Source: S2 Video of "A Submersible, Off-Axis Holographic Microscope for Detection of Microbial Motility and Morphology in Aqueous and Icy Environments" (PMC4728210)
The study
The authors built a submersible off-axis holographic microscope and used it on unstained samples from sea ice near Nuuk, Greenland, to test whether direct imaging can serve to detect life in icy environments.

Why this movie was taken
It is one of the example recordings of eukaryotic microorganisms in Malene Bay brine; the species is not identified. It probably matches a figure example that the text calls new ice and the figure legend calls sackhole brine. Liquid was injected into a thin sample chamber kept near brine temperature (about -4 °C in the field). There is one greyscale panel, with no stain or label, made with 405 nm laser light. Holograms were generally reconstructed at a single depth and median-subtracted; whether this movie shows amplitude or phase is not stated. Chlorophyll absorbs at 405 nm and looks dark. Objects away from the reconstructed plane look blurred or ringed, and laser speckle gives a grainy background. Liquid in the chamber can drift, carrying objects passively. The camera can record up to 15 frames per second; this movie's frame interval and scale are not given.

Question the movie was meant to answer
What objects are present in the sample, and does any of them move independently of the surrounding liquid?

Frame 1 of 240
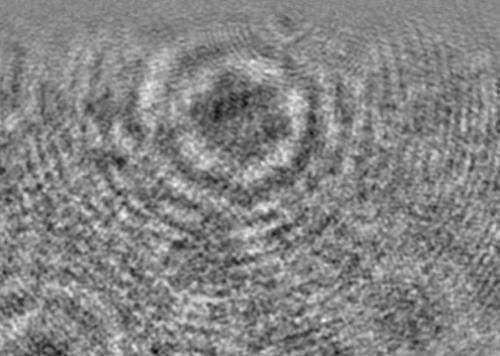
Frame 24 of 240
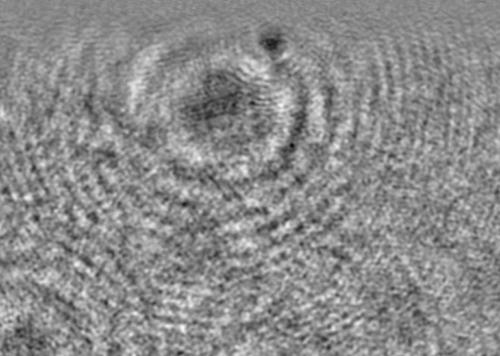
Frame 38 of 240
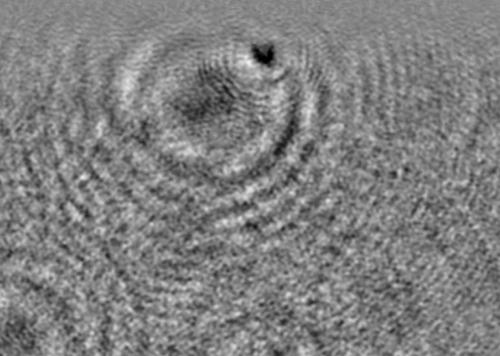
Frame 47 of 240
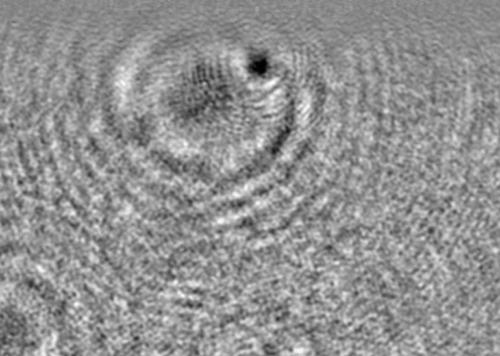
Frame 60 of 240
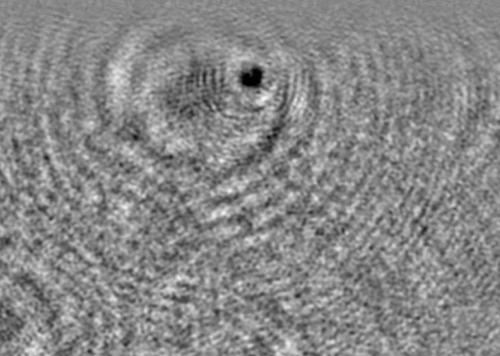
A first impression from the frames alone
Relative to the drifting brine, the small body moves almost straight along the image's vertical axis. Seen: read roughly from the contact sheets, the small body and the large body move left by nearly the same total, while the small body goes far down and the large body slightly up. Subtracting the large body's motion leaves a nearly straight path within a few degrees of the image vertical. The lower-left object moves left and up much like the large body, so two bodies of different appearance give a similar drift reference. Inference: the small body moves relative to the liquid, unless flow reverses with depth. A swimmer's heading need not align with a camera axis, so this alignment points to gravity or a chamber axis. If the chamber stood upright, settling, or gravity-guided swimming, becomes more likely than an arbitrary swimming heading. The notes compare the paths but do not draw this conclusion.

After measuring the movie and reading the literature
A cell's straight path: gravity not shown
In this one movie, one small dark cell travels almost straight down the picture once liquid drift is removed, but nothing shows that picture-down is the direction of gravity, and the trajectory figure that the paper links to this movie shows a cell that turned back.

First, what could not be tested. The paper does not record how the camera stood relative to gravity, and I could not prove that S2 is the recording shown in Fig 6H. There is one in-focus cell in one movie, and S2 itself contains no reversal. Sinking is therefore not excluded from these pixels alone.

The observation is right. Over the movie the small dark body moved 137 px left and 238 px down. The large out-of-focus body drifted 119-151 px left and 44-58 px up, and the lower-left object moved in nearly the same way while in view. Subtracting the large body's motion leaves about 281-293 px, between -3.7 and +3.2 degrees from image vertical over 11 estimates. In the two chained tracks the path strays less than 5 px sideways. The alignment is not exact: headings in quarters of the movie run from -9 to +6 degrees, and the first 100 frames measured against other drift regions give -2 to -8 degrees. Duplicate frames and a gap at frame 197 rule out speeds from frame counts, but the gap does not bend the path.

The interpretation is not supported. A random heading falls within 4 degrees of an image axis about one time in eleven, and the match was noticed afterwards. The image axis has no known meaning: Fig 9 had to be rotated 45 degrees to match the chamber, while drift in S2 runs at only 12-31 degrees, so even the chamber axis in this movie is uncertain. The box was photographed upright, tilted and on its side; upright, gravity would lie along the light path.

The strongest evidence against sinking comes from the paper. It sends the reader from a 110 s trajectory to S2, and in that trajectory the cell reversed near the edge while an out-of-focus body kept drifting one way. This holds only if the two are the same cell. Against that, the S2 track angle fits the outward leg only when mirrored.

Speed does not help: a 12 um cell could sink at roughly 2-5 um/s under assumed densities (formula), close to the reported 5 um/s. Other movies give little: bodies differed in heading in S3 and S9, but both S3 bodies moved broadly downward, three S6 bodies drifted upward together, and S9 contained serine.

The source legend already states that the drift is almost perpendicular to the swimming. What remains new is a drift-corrected angle for one cell. Its cause is untested; deciding it would need the recorded tilt and several cells, as studies with a known gravity axis have.

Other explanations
Passive settling with image-down = gravity: about 9%. For: one-way straight path; the body stays compact and dark over 240 px; Fig 5B shows the box lying on its side, which puts gravity somewhere in the image plane. Stokes estimate for a 12.5 um cell at 2 mPa s: about 2 um/s at 50 kg/m3 excess density, 5 um/s at about 120 (assumed values; formula). Against: reported reversal; an upright box (Fig 3) puts gravity along the light path; the two reference bodies do not sink image-down.

Gravity-, light- or chemically guided swimming: about 7%. One cell cannot test it; the reversal argues weakly against it.

Different flow at the cell's depth: about 6%. The cell and the references lie at different depths and no tracer at the cell's depth was found. Against: it would need flow across the drift at about twice its size in a closed channel; the paper reports no currents apart from drift.

Chamber-axis or wall guidance: about 3%. Fig 9 images were rotated 45 deg to match the chamber, and drift in Fig 8D is diagonal, so an unrotated image axis is not the chamber axis. Against that argument: S2 drift runs only 12-31 deg from the image axis, not 45, so S2 may be rotated or its drift may not follow the channel. A fringe excess at 30-45 deg in S2 does not decide it.

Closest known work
Nearest: PMC4728210 (source, opened): same movie, same claim of swimming across drift, plus a reversal in the linked figure; it gives no drift-subtracted angle. What is left as new is only that number for one cell.
PMC11902266 (passages read): same approach, subtracting the motion of three non-motile particles, at sites including Nuuk; sinking/floating used to separate cells from minerals. Not this cell.
PMC8401815 (passages read): holographic settling measurement along a known gravity axis, the control missing here.
PMC8309284 (passages read): single-cell gravitaxis in upright chambers over 29 experiments (8 positive, 7 negative, 14 moderate); shows the evidence that gravity guidance needs.

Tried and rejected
Dark-centre minimum for the large body failed at the end (178,144), so it was dropped.
Rotation of the body as a swimming sign: texture correlation falls to 0.16 by 5 unique frames and does not return, but moving over speckle could do this; not used.
S1 drift spots lost (CC 0.08-0.54; the one ring with CC 0.68 showed no displacement). S3 left ring not tracked: the start point was too near the edge.
S3 small dot +25 deg and top ring -20 deg from down; both move broadly downward, so they do not strongly exclude a shared component.
S6: displacements all upward in the three that moved, which looks like shared drift.
S9: two dark bodies head up and left, with serine present.
Match of S2 to Fig 6H by angle: inconclusive.

